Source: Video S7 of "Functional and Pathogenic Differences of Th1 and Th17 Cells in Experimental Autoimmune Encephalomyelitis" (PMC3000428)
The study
The authors take CD4+ T cells from 2D2 transgenic mice, whose T cell receptor recognises the myelin protein MOG, polarise them in vitro into Th1 or Th17 cells, and compare how they behave in mice and in co-culture with antigen-presenting cells.

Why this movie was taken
It is the isotype control antibody condition of a co-culture test; a companion movie uses an MHC class II blocking antibody. The filmed cells are FT7.1, a mouse L cell fibroblast line overexpressing the MHC class II molecule I-Ab and transduced to express GFP (green). GFP marks the fibroblasts; no label is described for the T cells. Freshly activated T cells were added at a stated ratio of 1:10, with MOG 35-55 peptide. Three panels, left to right: FT7.1 cells only, + Th1 cells, + Th17 cells. Wide-field fluorescence time-lapse; 10x is given for the matching figure. The printed clock runs from 1 to 38 hrs over 38 frames, so about 1 h per frame, although the caption says imaging every 30 min for 48 h. No scale bar visible.

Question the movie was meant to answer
Does the number, shape or green-covered area of the fibroblasts change over time in each panel, and do the three panels differ?

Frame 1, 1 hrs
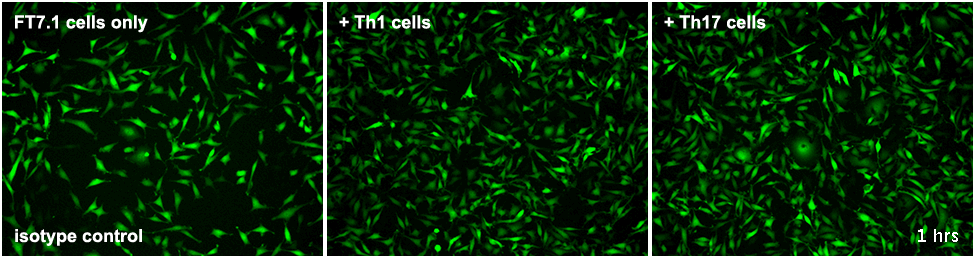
The FT7.1 fibroblasts here serve as artificial antigen-presenting cells. They overexpress I-Ab, which can hold MOG 35-55 peptide at the surface where the 2D2 T cell receptor recognises it. Recognition normally makes an effector T cell stop, form a contact and release cytokines, mainly IFN-γ from Th1 and IL-17 from Th17, and some CD4+ effectors can also kill through Fas ligand or perforin and granzymes. The experiment asks what this does to the presenting cell. The isotype antibody should leave I-Ab free, so recognition can proceed. The T cells carry no described label, so only the fibroblasts' GFP reports the outcome.

At 1 h the fibroblasts look healthy in all three cultures. Most are attached and spread into spindles or triangles with thin processes, and they retain cytoplasmic GFP, which a cell with a ruptured membrane would lose. The few compact, bright, round cells beside the Th1 cells could be dividing, poorly attached or dying, and they are too rare to indicate an attack. Uneven brightness probably reflects differences in GFP expression and cell thickness. The fibroblast-only culture starts visibly sparser, with open ground left to fill, so each culture is best compared with its own start.

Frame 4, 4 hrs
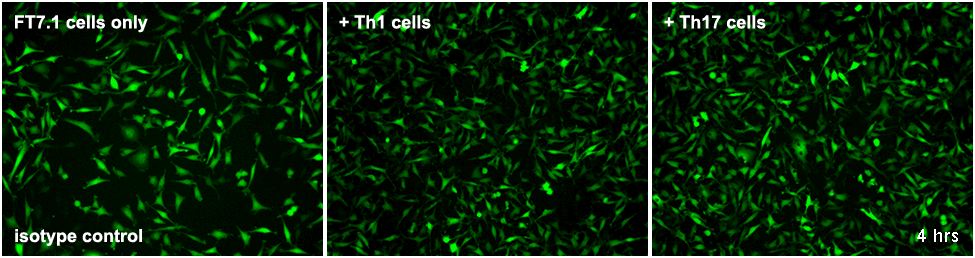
The fibroblasts keep crawling and re-extending their processes in all three cultures, and T cells have not yet caused any visible loss of them. Most remain spread and GFP-filled, and cover has not clearly fallen with either T cell type.

More cells have rounded up by 4 h, standing out brightly because a compact cell is thicker. This also happens among fibroblasts without T cells, so rounding alone does not show killing. Some is probably mitosis, since dividing fibroblasts normally withdraw from the substrate for about an hour, and some of the round cells lie in pairs. However, one bright pair beside the Th1 cells stays compact from 2 to 3 h, and a lobed cluster occupies about the same place at 4 h. That could be blebbing during apoptosis, or daughters slow to respread.

Early recognition and cytokine release could already be under way, but GFP in the fibroblasts cannot report them. Any effect on cell number would probably need longer.

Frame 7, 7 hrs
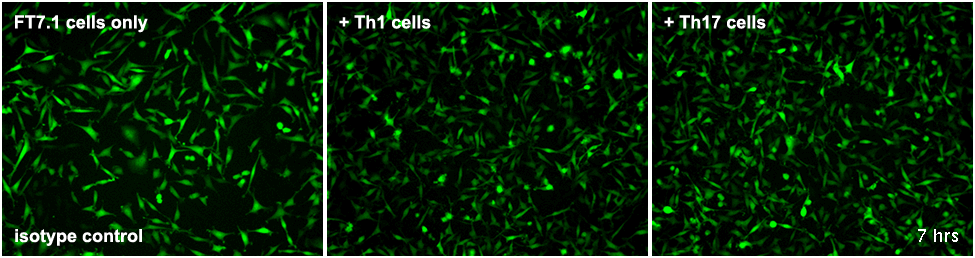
The fibroblasts beside Th1 cells are beginning to lose ground, slightly but earlier than their shapes suggest. Open ground there rises from about 7% at 1 h to 11% at 7 h, while it stays near 7 to 8% beside Th17 cells and shrinks among fibroblasts alone, which spread and divide into their gaps. Most cells in all three cultures are still spread, GFP-filled spindles, so the early loss could be detachment, retraction of processes or a few deaths.

Rounding does not yet separate the two T cell types: compact cells become more common beside both, to roughly a tenth of the cells. Fates differ, however. Beside the Th1 cells, one of the lobed clusters seen at 4 h gives way to angular, re-extending cells by 6 to 7 h, which fits division. The other, which I raised as possible blebbing, leaves a compact, bright body that never respreads, far too long for mitosis and more consistent with injury.

In the Th17 culture, one very large, flat fibroblast with dark, probably vacuolar, holes draws in its margins and becomes narrower. That suggests contraction concentrating its GFP into a thicker body, perhaps from stress or crowding. One unusual cell cannot show Th17 killing, and T cell contacts remain invisible.

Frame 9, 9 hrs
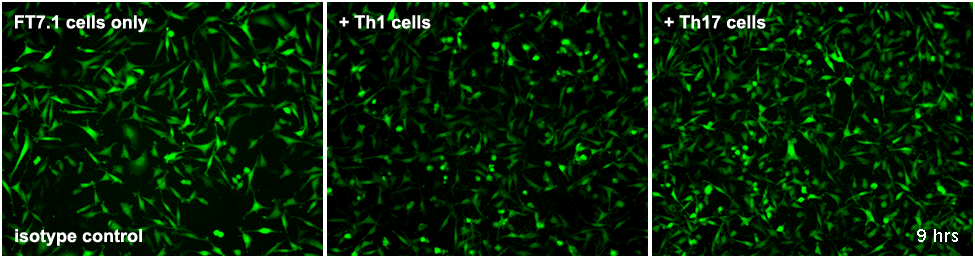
The fibroblasts beside Th1 cells are now rounding up in greater numbers and losing cover. Open ground there reaches about 14%, twice its starting value, and roughly a fifth fewer GFP-filled cells can be distinguished than at 1 h, while the Th17 culture keeps its number and its cover. Small groups of compact, bright cells sit between spindles that remain mostly attached. More mitosis alone would not remove cover, so early detachment or apoptosis, perhaps through Fas ligand, is the better reading, although GFP cannot confirm death. The compact body that persisted from the cluster at 4 h is still unspread.

The Th17 culture has nearly as many round cells, so rounding itself is not what distinguishes Th1; the failure to keep cover is. Recovery is visible beside the Th17 cells: a bright, branched fibroblast rounds into a lobed body at 8 h, and by 9 h separate angular bright cells lie nearby, which fits division and respreading. The large flat fibroblast narrows at 8 h, then re-extends processes by 9 h, so its contraction looks like reversible crawling, weakening my stress suggestion.

Among fibroblasts alone, round cells stay few and the open ground continues to fill.

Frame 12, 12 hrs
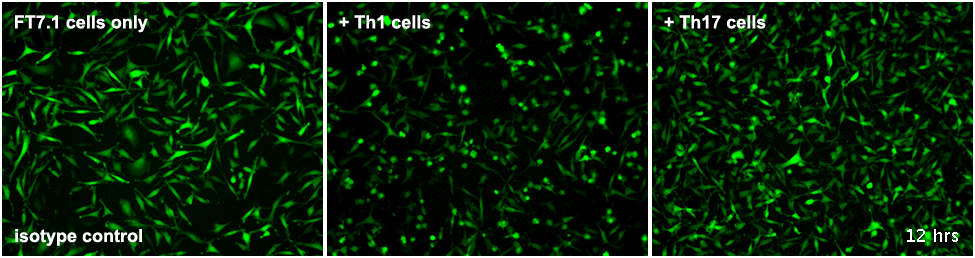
The fibroblasts beside Th1 cells are now losing their attachment much faster than they recover it. Compact, GFP-bright cells accumulate hour by hour, many in clusters, until they make up about a quarter of the visible cells; spindles thin out and open ground widens from about 14% at 9 h to 24%. Mitosis alone fits poorly: it should soon return spread daughters and add cover. The loss that began earlier therefore looks increasingly like injury, probably early apoptosis or detachment. Retained GFP suggests that many rounded cells still have intact membranes. Th1 cells could be acting through Fas ligand or perforin and granzymes, perhaps helped by IFN-γ, but this movie cannot identify the route or show that I-Ab recognition is needed.

Beside Th17 cells, the fibroblast layer stays dense. Most of the round group seen at 9 h is gone an hour later without leaving a gap, which favours respreading, although a few compact cells remain. Fibroblasts alone stay spread and fill some open ground, so general culture failure is unlikely.

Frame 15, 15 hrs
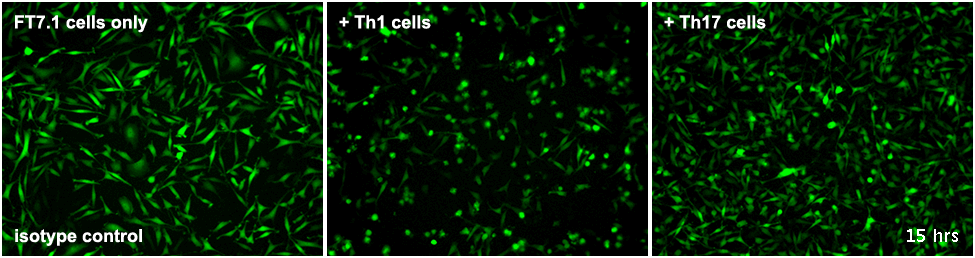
The fibroblasts beside Th1 cells keep detaching from the substrate, and the loss now clearly exceeds any replacement. Attached spindles become sparser from 12 to 15 h and open ground grows from about a quarter to a third of the field, while compact, GFP-filled cells persist singly and in clusters. Some look blurred, probably because they have lifted above the focal plane. Such a steady decline suggests that fibroblasts are being injured at different times, perhaps as motile Th1 cells reach them or as cytokines build up. Many may be in early apoptosis with membranes still intact, but GFP alone cannot confirm death.

Fibroblasts alone continue to spread. One rounds up at 14 h and two smaller bright cells occupy its place at 15 h, which fits division. Yet a small group of compact cells there has stayed poorly spread for hours, so delayed respreading also happens without T cells.

Beside Th17 cells, the layer stays dense, although small gaps open and round cells persist. One seems to stay round for all three hours, long for mitosis; limited injury is possible here too, but the compact group in the fibroblast-only culture shows that persistence alone does not prove it.

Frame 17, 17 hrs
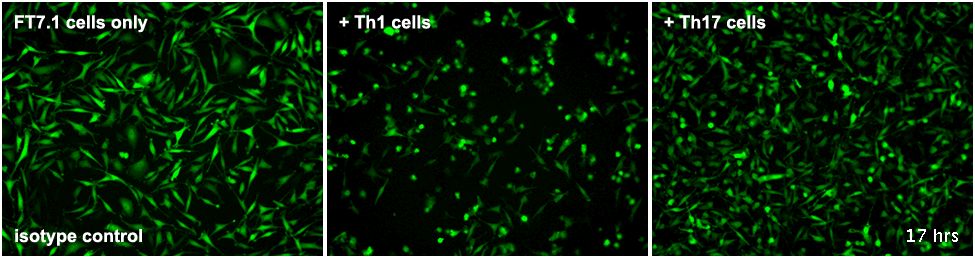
The fibroblasts beside Th1 cells keep losing ground, and the culture now seems to be losing cells as well as attachment. A large bare area opens through the middle, where thin spindles still lay at 15 h, and it does not refill. Many survivors are compact and GFP-bright, some in blurred clumps that change arrangement between hours, as loosely held cells would. Where GFP-filled bodies vanish, the cells have probably floated off or ruptured and leaked their GFP; these images cannot separate the two. Remaining spindles show that injury is still uneven, perhaps because T cell encounters are staggered.

Beside Th17 cells, the fibroblasts are still repairing their layer. Spindles move into the gap next to the large bright fibroblast, which stretches out at 16 h and shortens again by 17 h. This weakens my 15 h suggestion that such gaps meant injury, although scattered round cells persist.

Fibroblasts alone remain spread and have filled about half of the ground that was open at the start, with a new round pair that fits division.

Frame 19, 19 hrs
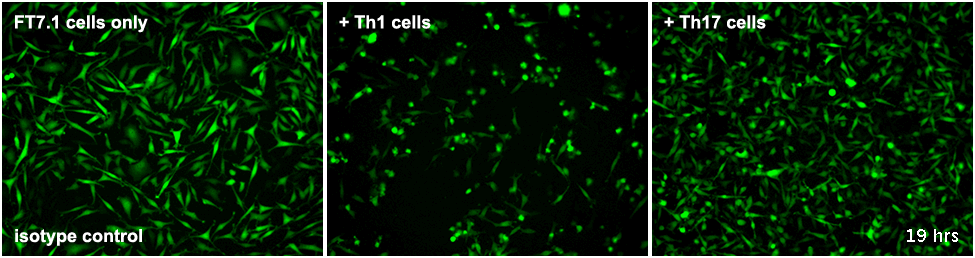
The fibroblasts beside Th1 cells continue to fail as an attached layer, and some may now be breaking apart. Loose clumps of GFP-filled cells become separate round bodies, several much smaller than a whole cell, around a dim, blurred mass. That suggests apoptotic fragmentation, although tilted or partly lifted cells could look similar. A few spindles stay elongated and change shape, so survivors can still crawl, but too few remain to close the bare areas, which spread further through the centre and lower part of the culture.

Fibroblasts alone offer a useful comparison: the round pair from 17 h is no longer distinct by 19 h and leaves no lasting gap, which fits daughters respreading. Beside Th1 cells, one compact pair persists throughout this interval, which fits injury better than normal division.

Beside Th17 cells, the layer stays dense. A few bright cells round up among the spindles, but without widening gaps, so any injury remains limited.

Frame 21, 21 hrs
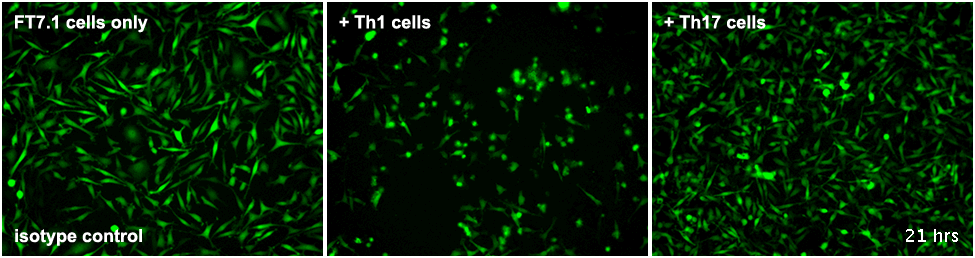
The detached fibroblasts beside Th1 cells are now being gathered into clumps, and for two hours rearrangement outweighs loss. Total open ground holds at about 52 to 53% from 19 to 21 h and the number of distinguishable bodies barely changes, yet separate blurred clumps at 20 h shift over distances of many cell widths and by 21 h lie close together in one loose aggregate, leaving the substrate above them almost empty. Loosened cells may drift together, or a retracting sheet may pull them; unlabelled T cells could also help bind them. The aggregate's grainy, dim core might be dying cells or material out of focus. The small bodies I read as fragments at 19 h partly merge into it, so some may be whole shrunken cells. A few attached spindles persist, one re-extending processes beside a compact cell, so injury remains incomplete.

Fibroblasts alone round up and recover: a pair appears at 20 h and is gone by 21 h without a gap, fitting division. Beside Th17 cells, a small round group persists, but the surrounding layer stays dense.

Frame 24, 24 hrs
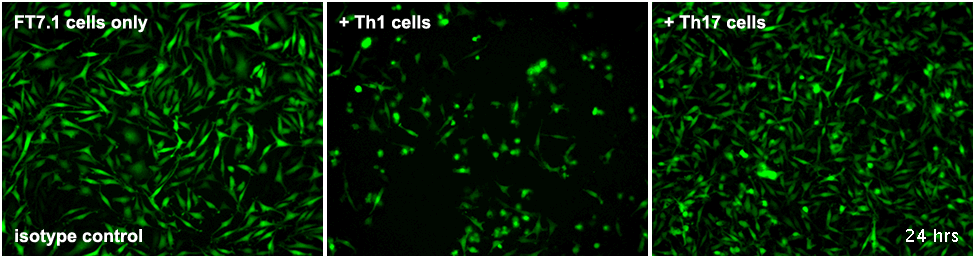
The fibroblasts beside Th1 cells are lost again after the pause at 19 to 21 h, and a resistant minority now stands out. Open ground rises to about 60% and roughly a fifth of the remaining bodies disappear. The loose aggregate contracts into a tight clump by 23 to 24 h and its grainy core dims, probably as loosened cells stick together while others float off or leak their GFP. A smaller clump nearby breaks into separate round bodies, so these cells are only weakly held. Meanwhile a few attached spindles stretch long, thin processes across bare ground, and one fibroblast that appears drawn in beside two round bodies at 22 h is star-shaped by 24 h. Retraction here is therefore not always fatal. The survivors may have escaped T cell contact or have resisted injury, but they are not refilling the gaps.

Beside Th17 cells, part of the round group I noted at 21 h respreads by 22 to 23 h without a gap, but one of its cells stays round through 24 h, too long for ordinary mitosis.

Fibroblasts alone show the same mixture. In a ring of compact cells at 22 h, one bright pair has spread by 24 h, while several small neighbours stay compact, as some there have for hours. Poor or delayed spreading therefore does not need T cells.

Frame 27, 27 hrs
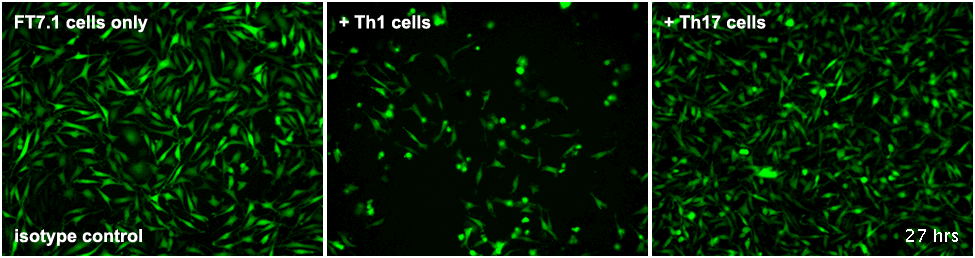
The Th1 culture is shifting from active loss toward a sparse population of surviving fibroblasts. The tight clump loosens and by 27 h only a few GFP-bright round bodies remain, while the crowd of round cells below also thins, probably as dying cells float off or lose GFP. Attached spindles keep crawling and re-extending processes, so their cytoskeleton and adhesions still work. They may have escaped lethal contact, or T cell killing may be waning, but they leave the bare areas open. Small bright lobes stay against one flat survivor for all three hours; these may be apoptotic fragments stuck to it or being engulfed, though they could be part of the cell.

Fibroblasts alone again produce round cells at 26 h that give way to smaller angular ones by 27 h, fitting division. Beside Th17 cells, at least two compact cells persist from 24 to 27 h, long for mitosis, so isolated injury remains possible, but the surrounding layer stays dense.

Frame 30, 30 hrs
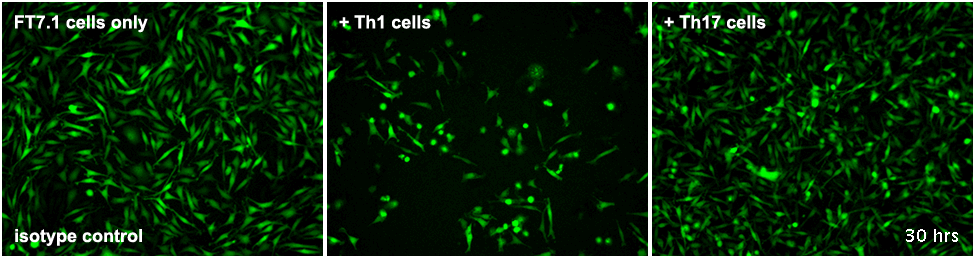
The Th1 culture has settled into a sparse remnant in which surviving fibroblasts still adhere and crawl while others continue to fail. At the edge of the bare centre, a spindle appears to retract into a dim disc by 28 h, stays that way at 29 h, and is spread again by 30 h as a single cell, so this looks like reversible loss of adhesion rather than division. Nearby, a small lobed body never respreads and by 30 h lies as separate pieces, which fits apoptotic fragmentation. New round cells also gather among the spindles, so injury probably continues at a low rate, and the survivors still do not refill the ground.

In the upper clump, the bright round cell disappears by 30 h, leaving a speckled mass. Its grainy core had therefore not vanished as I implied; it may hold GFP-bearing debris, possibly with unlabelled T cells.

Fibroblasts alone stay nearly confluent. Beside Th17 cells, a few more round cells cluster by 29 to 30 h, but the layer holds.

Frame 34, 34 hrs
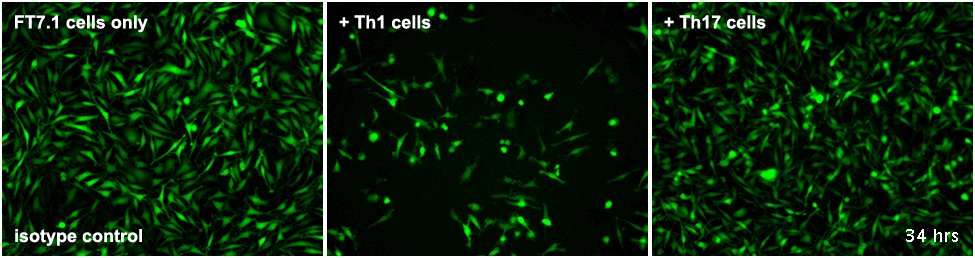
The fibroblasts beside Th1 cells remain a sparse remnant, with no net regrowth despite ample open ground. Spindles still crawl and reshape their processes, while round cells persist or appear among them, so survivors either divide too rarely or lose daughters about as fast as they make them. IFN-γ may contribute: it slows division in some cells, such as neural progenitors (PMC4499753), but it enhances TNF-driven proliferation of synovial fibroblasts (PMC6972945), so its effect here cannot be assumed. The speckled mass shifts toward the survivors from 32 h and is dim by 34 h, which suggests loosely held debris losing GFP or leaving focus.

Fibroblasts alone show that the medium still supports division: near the top of the layer, a bright spindle becomes a sphere at 31 h and spread cells occupy the site afterwards, while several other round pairs come and go without gaps.

Beside Th17 cells, the layer stays dense. At least two cells stay round from 31 to 34 h, too long for ordinary mitosis, so scattered injury or arrest is possible. The large bright fibroblast again becomes compact, as it has done reversibly before.

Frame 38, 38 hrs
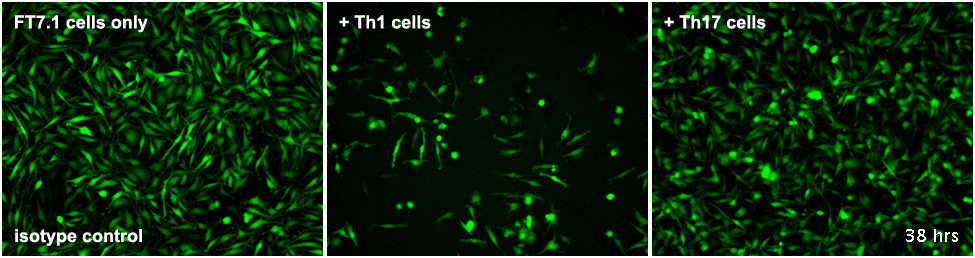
By 38 h the three cultures have reached different outcomes: fibroblasts alone keep a nearly confluent, dividing layer, Th1 cells leave a sparse remnant, and Th17 cells leave a dense layer with scattered rounding. Among fibroblasts alone, an angular cell becomes a sphere at 36 h, two-lobed at 37 h and angular again by 38 h, the sequence expected of mitosis and respreading.

Beside Th1 cells, elongated survivors still crawl, but round cells collect among them and in the lower group, and the bare ground stays near 60% of the field. Continued injury probably offsets any division.

Beside Th17 cells, compact GFP-bright cells make up about a tenth of the layer, much as they have since about 7 h. Several look larger and softer than before, but this culture is drifting out of focus, so that is not evidence of a late wave of injury. The large fibroblast's outline becomes lobed, which could be real contraction or cells piled together. Cover is not lost.

The contrast fits strong Th1 cytotoxicity. In the companion movie, where I-Ab is blocked, the fibroblasts beside Th1 cells still form a dense layer at 38 h, so most of the loss here depends on recognition through I-Ab rather than on the presence of Th1 cells alone.

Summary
FT7.1 fibroblasts act as antigen-presenting cells: their I-Ab can display MOG 35-55 to 2D2 T cells, and the isotype antibody should leave this recognition free. T cells are unlabelled, so fibroblast shape and retained GFP report only the outcome. Fibroblasts alone spread, divide and fill open ground, which falls from about 30% at 1 h to 15% at 17 h and 8% at 38 h. Rounded cells there usually give way to spread cells without leaving gaps, but a small group stays compact for many hours, so persistent compactness alone does not prove T cell injury.

Beside Th1 cells, fibroblasts still look mostly healthy at 7 h, but open ground is already rising, from about 7% at 1 h to 11%, and reaches 14% by 9 h. Loss accelerates from 9 to 19 h, when 53% is bare, pauses at 19 to 21 h while loose cells clump, and ends near 60% by 24 h. A sparse, crawling remnant persists to 38 h without refilling the ground. Asynchronous apoptosis is a likely cause. Elsewhere, CD4+ T cells kill peptide-loaded targets through Fas ligand without needing granzyme B (PMC5552859), but nothing here identifies the route.

Beside Th17 cells, the layer stays dense. Rounding rises by about 7 h to roughly a tenth of the cells and then holds.

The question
Yes, the panels differ, clearly for Th1. Fibroblasts alone gain cover (1, 19 and 38 h), and distinguishable bodies rise from about 170 to 265. Beside Th1 cells, bodies fall from about 280 to 230 by 9 h, 120 by 19 h and 85 to 95 from 24 h on. Beside Th17 cells, which started at similar density, about 290 bodies become about 265 and open ground stays near 5 to 8%, so no substantial loss is seen. Bodies are approximate counts of bright centres, and each condition shows one field. Compact cells rise early beside both T cell types, so the difference lies in whether cover is kept.

In the companion movie with I-Ab blocked, open ground beside Th1 cells rises only from about 5% to 11% by 22 h and returns to 5% by 37 h. Most of the loss here therefore depends on I-Ab, although that culture started somewhat denser. Death itself and its route are not shown directly. The hourly clock disagrees with the caption, so absolute times are uncertain.

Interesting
1. Some fibroblasts survive Th1 cells, and a few that drew in or rounded up respread (22 to 24 h; 28 to 30 h). They may have low I-Ab, resist apoptosis or escape contact. Survival is clear; the reason is not. Sorting survivors, measuring I-Ab and Fas, and adding fresh Th1 cells would test this.

2. Survivors do not regrow despite open ground from 24 to 38 h, whereas the I-Ab-blocked Th1 culture regains its modest loss. IFN-γ may arrest division, or continuing death may cancel it. I am confident there is no obvious regrowth, but not why. A cell-cycle reporter with a caspase dye, with and without IFN-γ blockade, would separate these.

3. The killing route is open. In companion movies with astrocytes, a different target, wide gaps still open beside Th1 cells when Fas ligand, granzyme B, caspases or IFN-γ are blocked singly. This was judged by eye, so partial protection could be missed. Combined blockade on FT7.1 cells, with a caspase dye, would test redundancy.

4. Th17 cells leave a dense layer with more rounding than fibroblasts alone. Th17 cells can acquire IFN-γ production in mice (PMC7694901), but no delayed killing appears by 38 h, and crowding or division could explain the rounding. Labelled T cells, an IFN-γ reporter and no-peptide controls would help.

